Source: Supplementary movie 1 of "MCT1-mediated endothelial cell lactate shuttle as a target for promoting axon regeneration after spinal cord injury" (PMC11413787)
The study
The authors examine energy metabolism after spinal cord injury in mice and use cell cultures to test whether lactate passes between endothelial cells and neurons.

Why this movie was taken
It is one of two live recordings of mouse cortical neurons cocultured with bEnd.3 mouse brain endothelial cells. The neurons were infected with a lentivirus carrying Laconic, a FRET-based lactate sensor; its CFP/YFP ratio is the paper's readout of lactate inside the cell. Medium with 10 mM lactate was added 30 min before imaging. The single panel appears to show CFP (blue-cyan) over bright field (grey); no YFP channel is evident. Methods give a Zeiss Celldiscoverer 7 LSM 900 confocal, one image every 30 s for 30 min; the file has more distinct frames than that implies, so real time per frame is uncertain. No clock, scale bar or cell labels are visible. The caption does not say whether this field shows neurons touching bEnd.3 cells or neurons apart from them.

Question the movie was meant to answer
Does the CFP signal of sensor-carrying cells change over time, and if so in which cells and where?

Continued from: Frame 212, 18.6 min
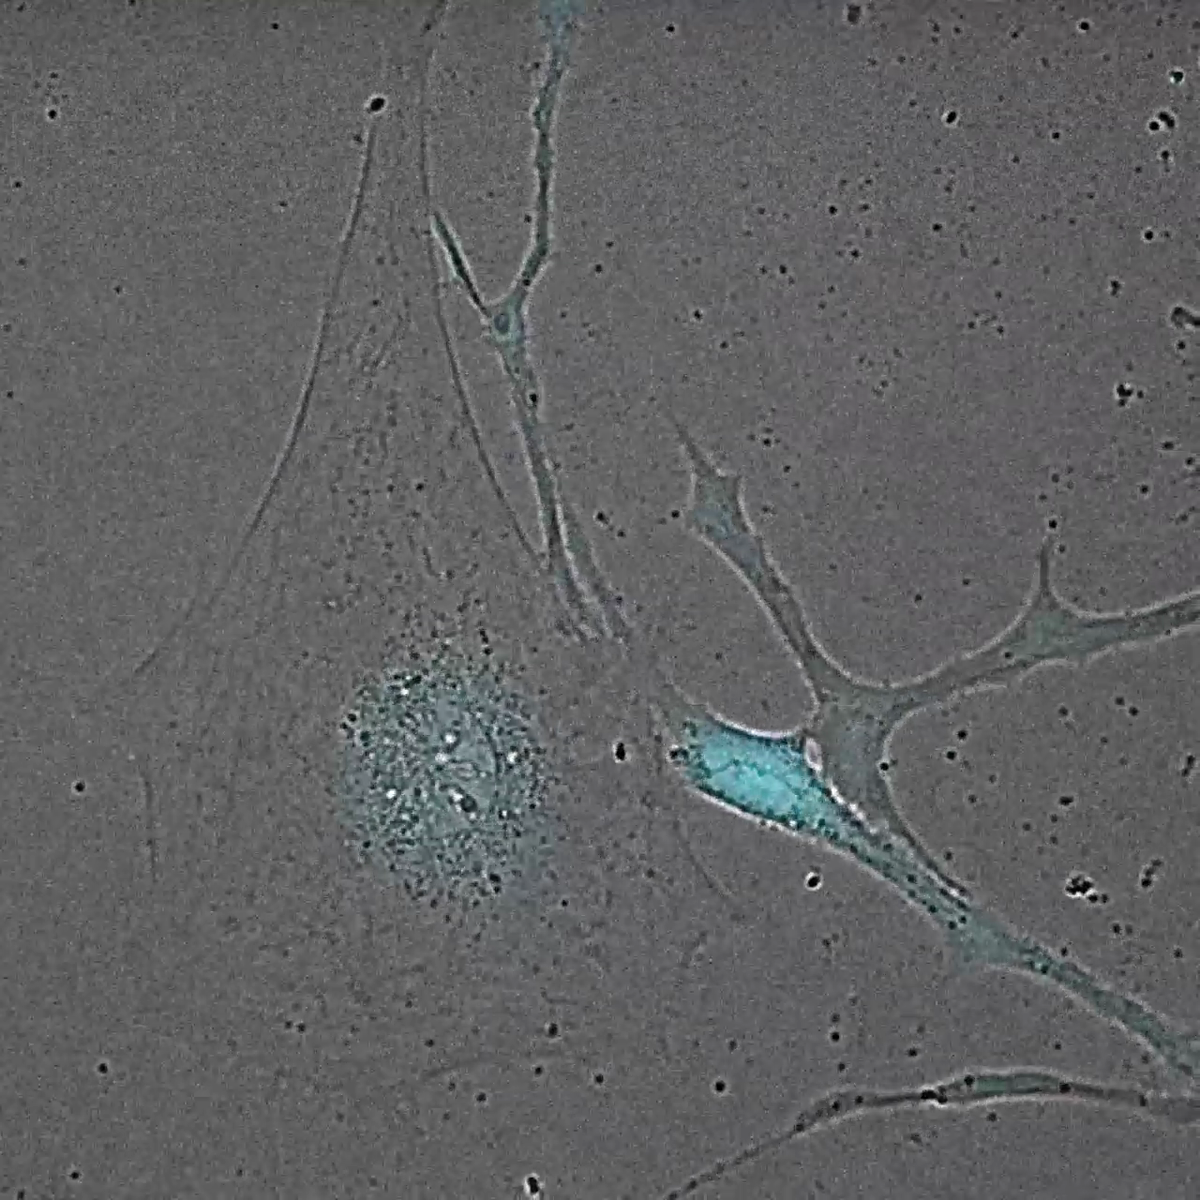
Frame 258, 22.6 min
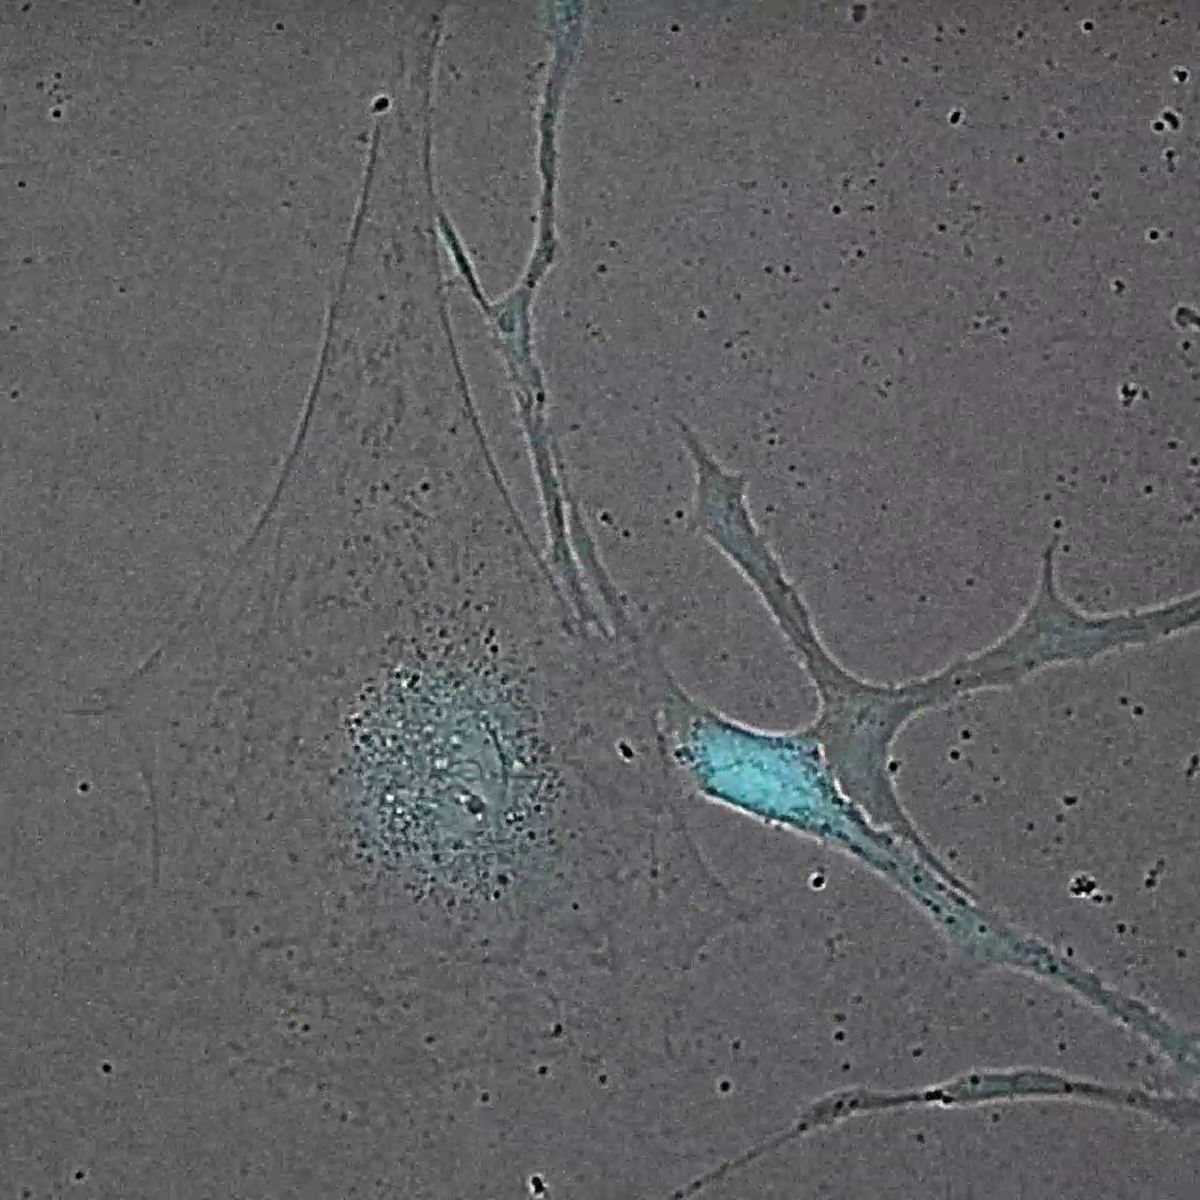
The CFP-bright cell is closing up against the branched cell. The gap between them stays open through about 21.1 min, then pinches to a thin line by about 22.2 min as the soma's shoulder fills out. Actin-driven spreading of one or both edges would do this, but bright field cannot show whether adhesion follows.

The same cell's veil facing the flat cell keeps its sharply curved edge and extends only slightly, its corner reaching toward the tips of the nearby slender processes. The soma stays in place relative to the substrate, so this remains local protrusion rather than migration.

CFP in the soma rises by a further 8%, to about 1.6 times its starting level, and the internal dark line is partly lost. The gain coincides with the shoulder filling, so added cytosol depth could explain it as readily as lactate uptake. The process and branched cell show no clear matching step, but their signal is too weak for this to count strongly against lactate. The flat cell's perinuclear granules keep rearranging.

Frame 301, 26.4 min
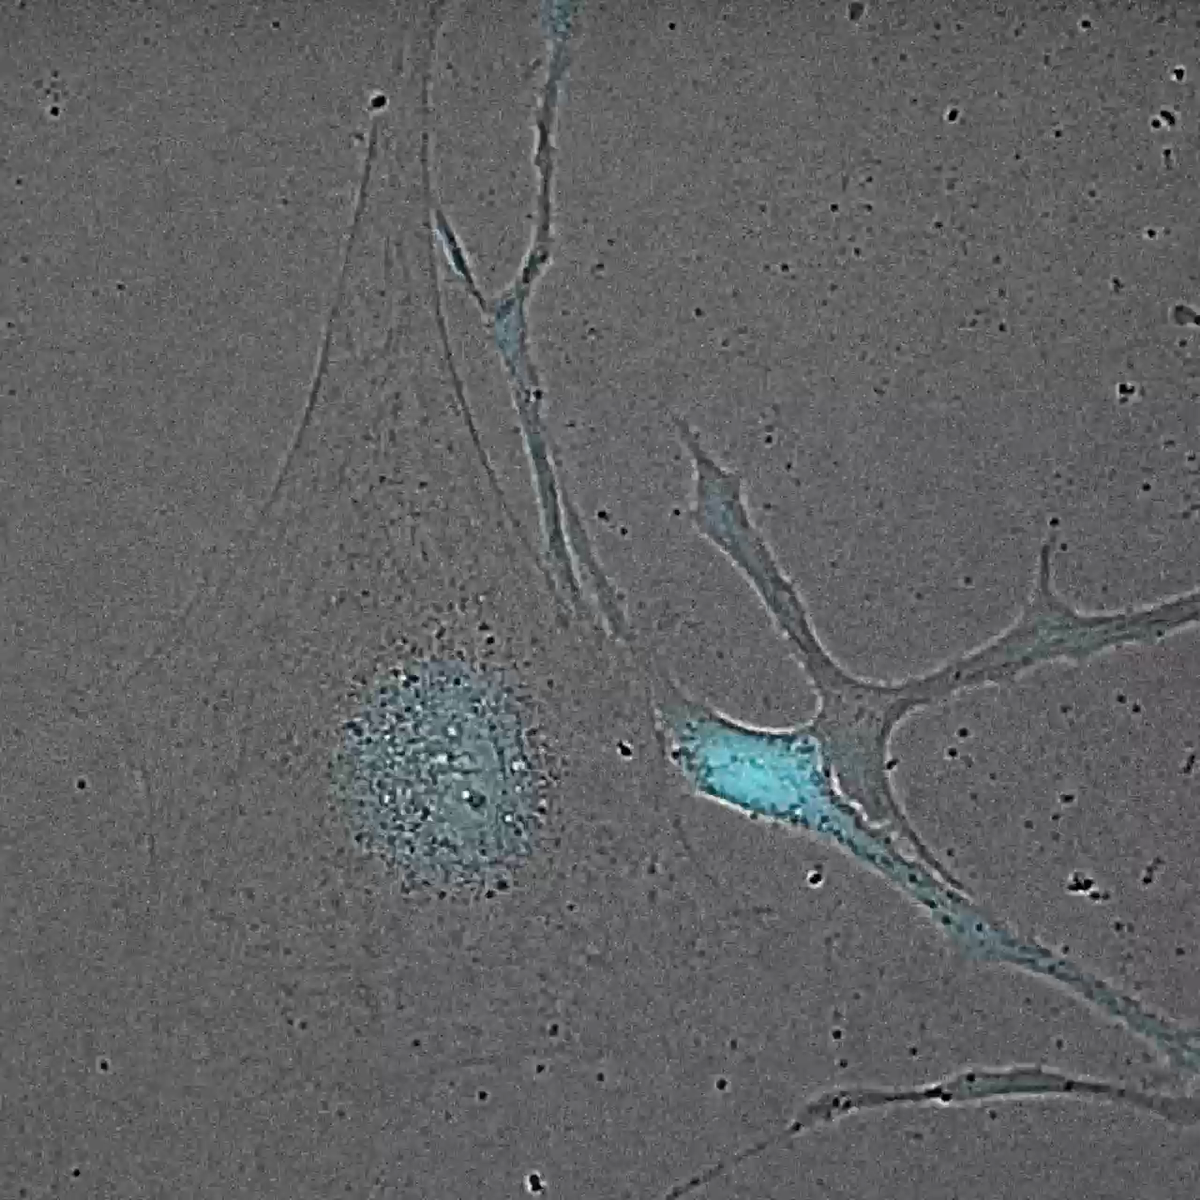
The CFP-bright cell fills the last of the gap beside the branched cell. At about 23.2 min its shoulder swells into a rounded lobe, and dark granules sit inside it where the gap had been; the lobe then flattens against the neighbour with a smooth rim. This fits cytosol and organelles following an edge that actin has already advanced, although pressure-driven bulging would look similar.

On the opposite side, the veil toward the flat cell holds its outline. Granules and sensor-filled cytosol reach its base but not much beyond, as they did before, so this protrusion is maintained rather than growing. It has not collapsed, which weakens my suggestion that it was a poorly attached probe. The tapering process still anchors the cell and there is no clear translocation.

The soma's dark line breaks into scattered dots late in the interval, which again favours mobile organelles over a fixed nuclear border.

CFP in the soma climbs more slowly here, by about 3%, and its bright area does not grow. The flat cell's haze and several slender processes change tone abruptly together in the last frame. The video refreshes its faint colours there, so that step cannot be dated or read as simultaneous lactate entry.

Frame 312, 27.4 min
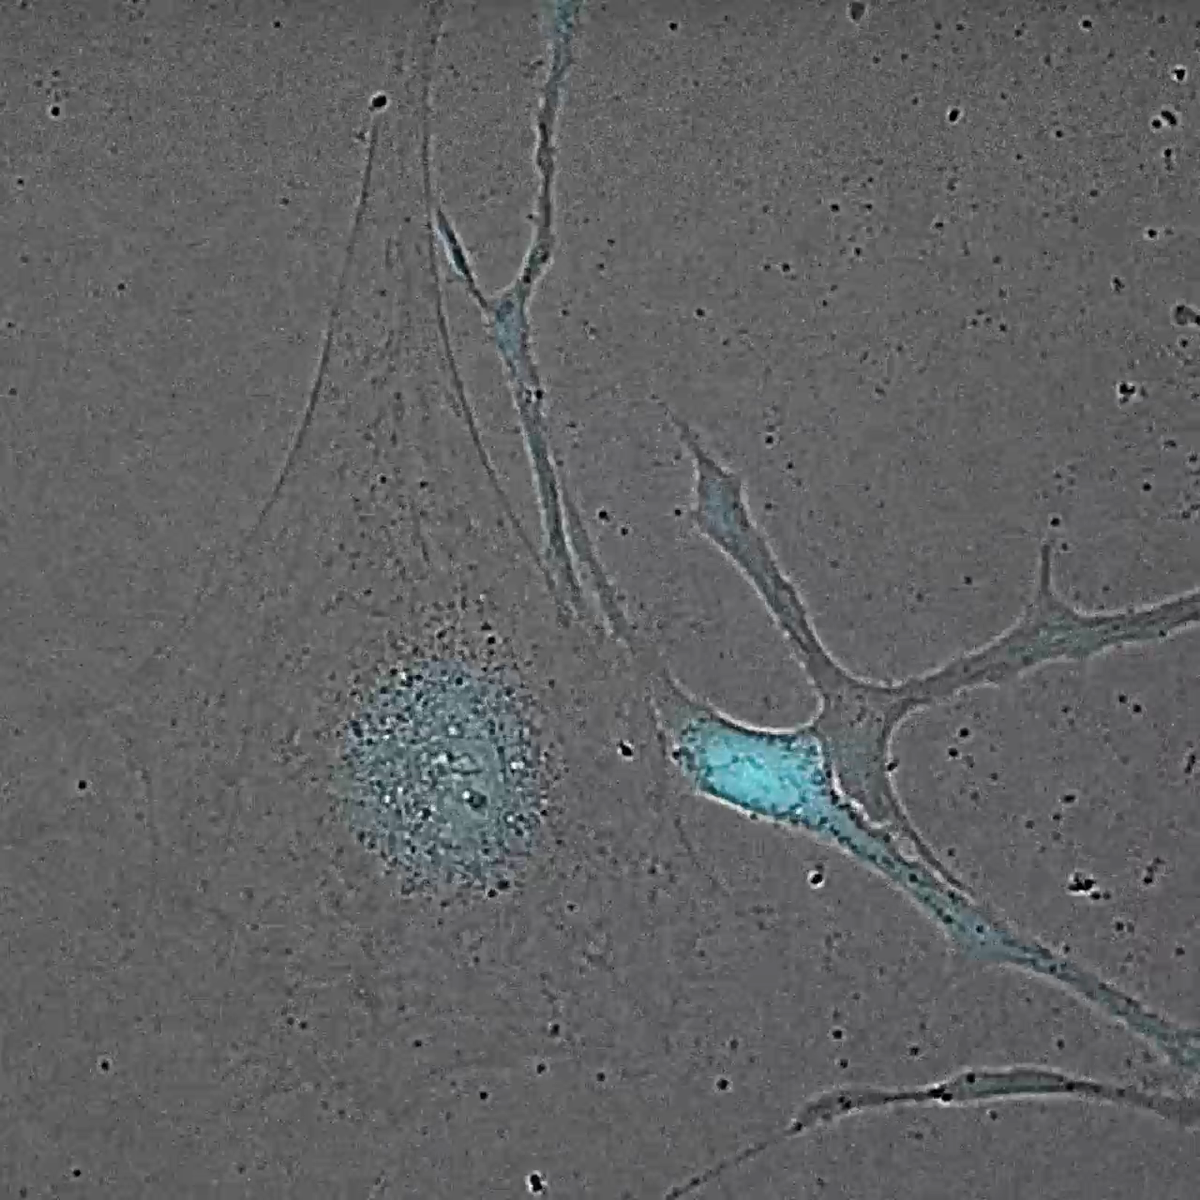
The CFP-bright cell mostly holds the shape it reached a minute ago, so its cytoplasm is consolidating against the neighbour rather than advancing. Sensor-filled cytosol still occupies the base of the veil, and the veil's curved upper edge is easier to follow toward the tips of the slender processes. Actin may have added a little membrane there, but the gain is too small to separate from image texture. The shoulder stays pressed against the branched cell, and the tapering process has not pulled in, so the cell is still not migrating.

Inside the soma, dark dots again lie partly in a curved line around the brightest region. Because this line keeps breaking up and returning, my last preference for mobile organelles over a nuclear border was too firm; granules gathering beside a nucleus could explain both.

CFP in the soma edges up by only 1–2% in this minute, but that continues a slow climb to about 1.7 times its starting level. The process and flat cell show no step of their own. No signal visibly passes between cells, and CFP alone cannot tell rising lactate from a deeper soma.

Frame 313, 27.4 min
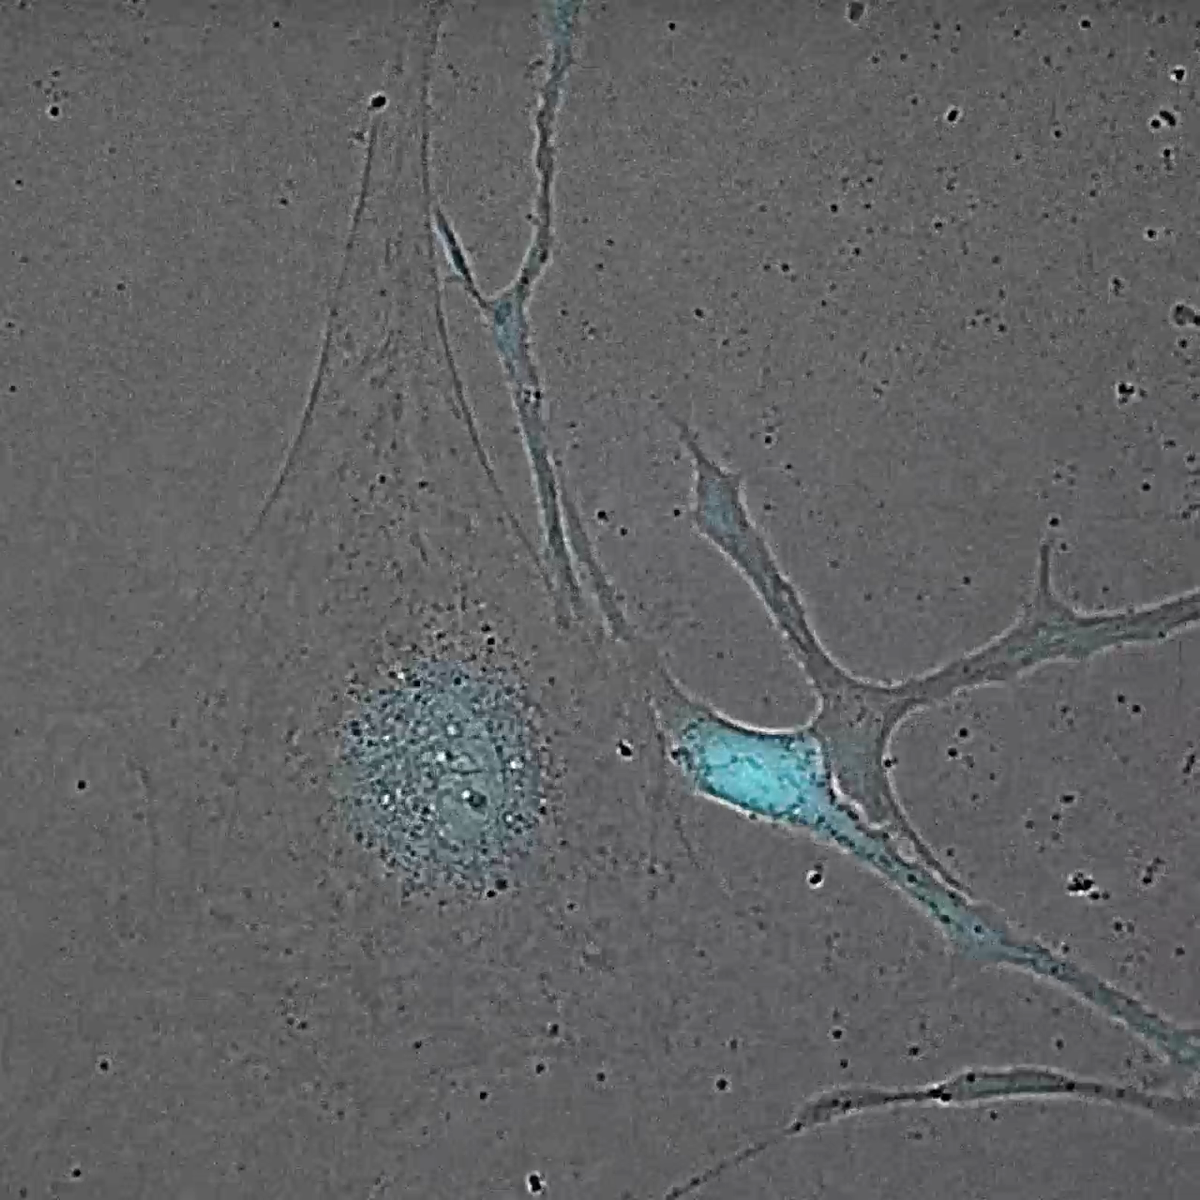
The cells keep their shapes across two neighbouring exposures, about half a minute apart although the labels nearly coincide. The CFP-bright cell keeps its filled shoulder, thin veil and contact with the branched cell. Its slight displacement is shared by loose particles on the substrate, so the field drifted and the cell did not crawl.

The flat cell's largest features hold their arrangement around a smoother oval containing a dark body, probably the nucleus and a nucleolus. The small granules around it still change places about as much as they did earlier in such an interval, so organelle traffic continues. Its haze spans this whole thick centre and fades in the thin margin, as expected if cell depth sets much of the brightness. Weak sensor expression and autofluorescence both remain possible.

Over the recording so far, the clearest events are local protrusion, closing of the gap and organelle movement, together with a slow rise of soma CFP to about 1.7 times its start. That rise is real in the image, but without YFP it cannot be assigned to lactate, and no signal is seen passing between cells.

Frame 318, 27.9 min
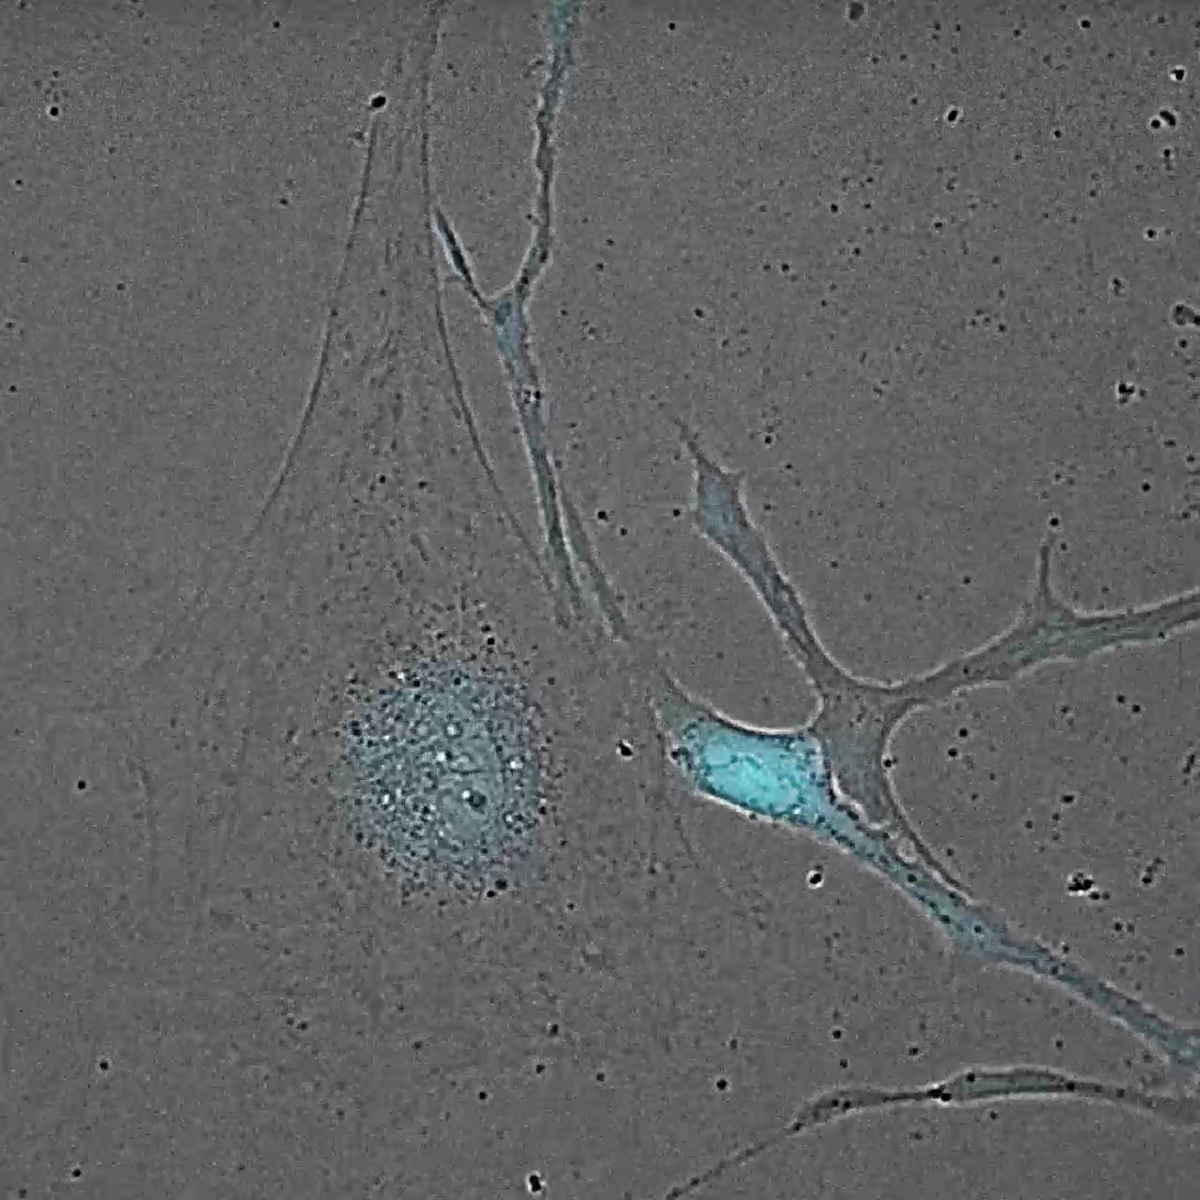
The cells do not move in this interval, because these frames repeat a single exposure and no biological time passes. The CFP-bright cell's outline, the soma's granules, the flat cell's granules and the contact with the branched cell are therefore the same picture throughout.

Faint sensor signal now shows in the CFP-bright cell's veil toward the flat cell, almost to its leading corner. It appears in one step around 27.7 min, within that repeated exposure, so the video's colour was updated late and the veil did not fill then. What it does tell us is where the sensor already was. Laconic is a soluble protein that should diffuse across a few micrometres within seconds, so the veil was probably never free of it, as I implied at 14.8 min, only too thin for its signal to show.

The step is not evidence for lactate entry either, and no signal passes between cells.

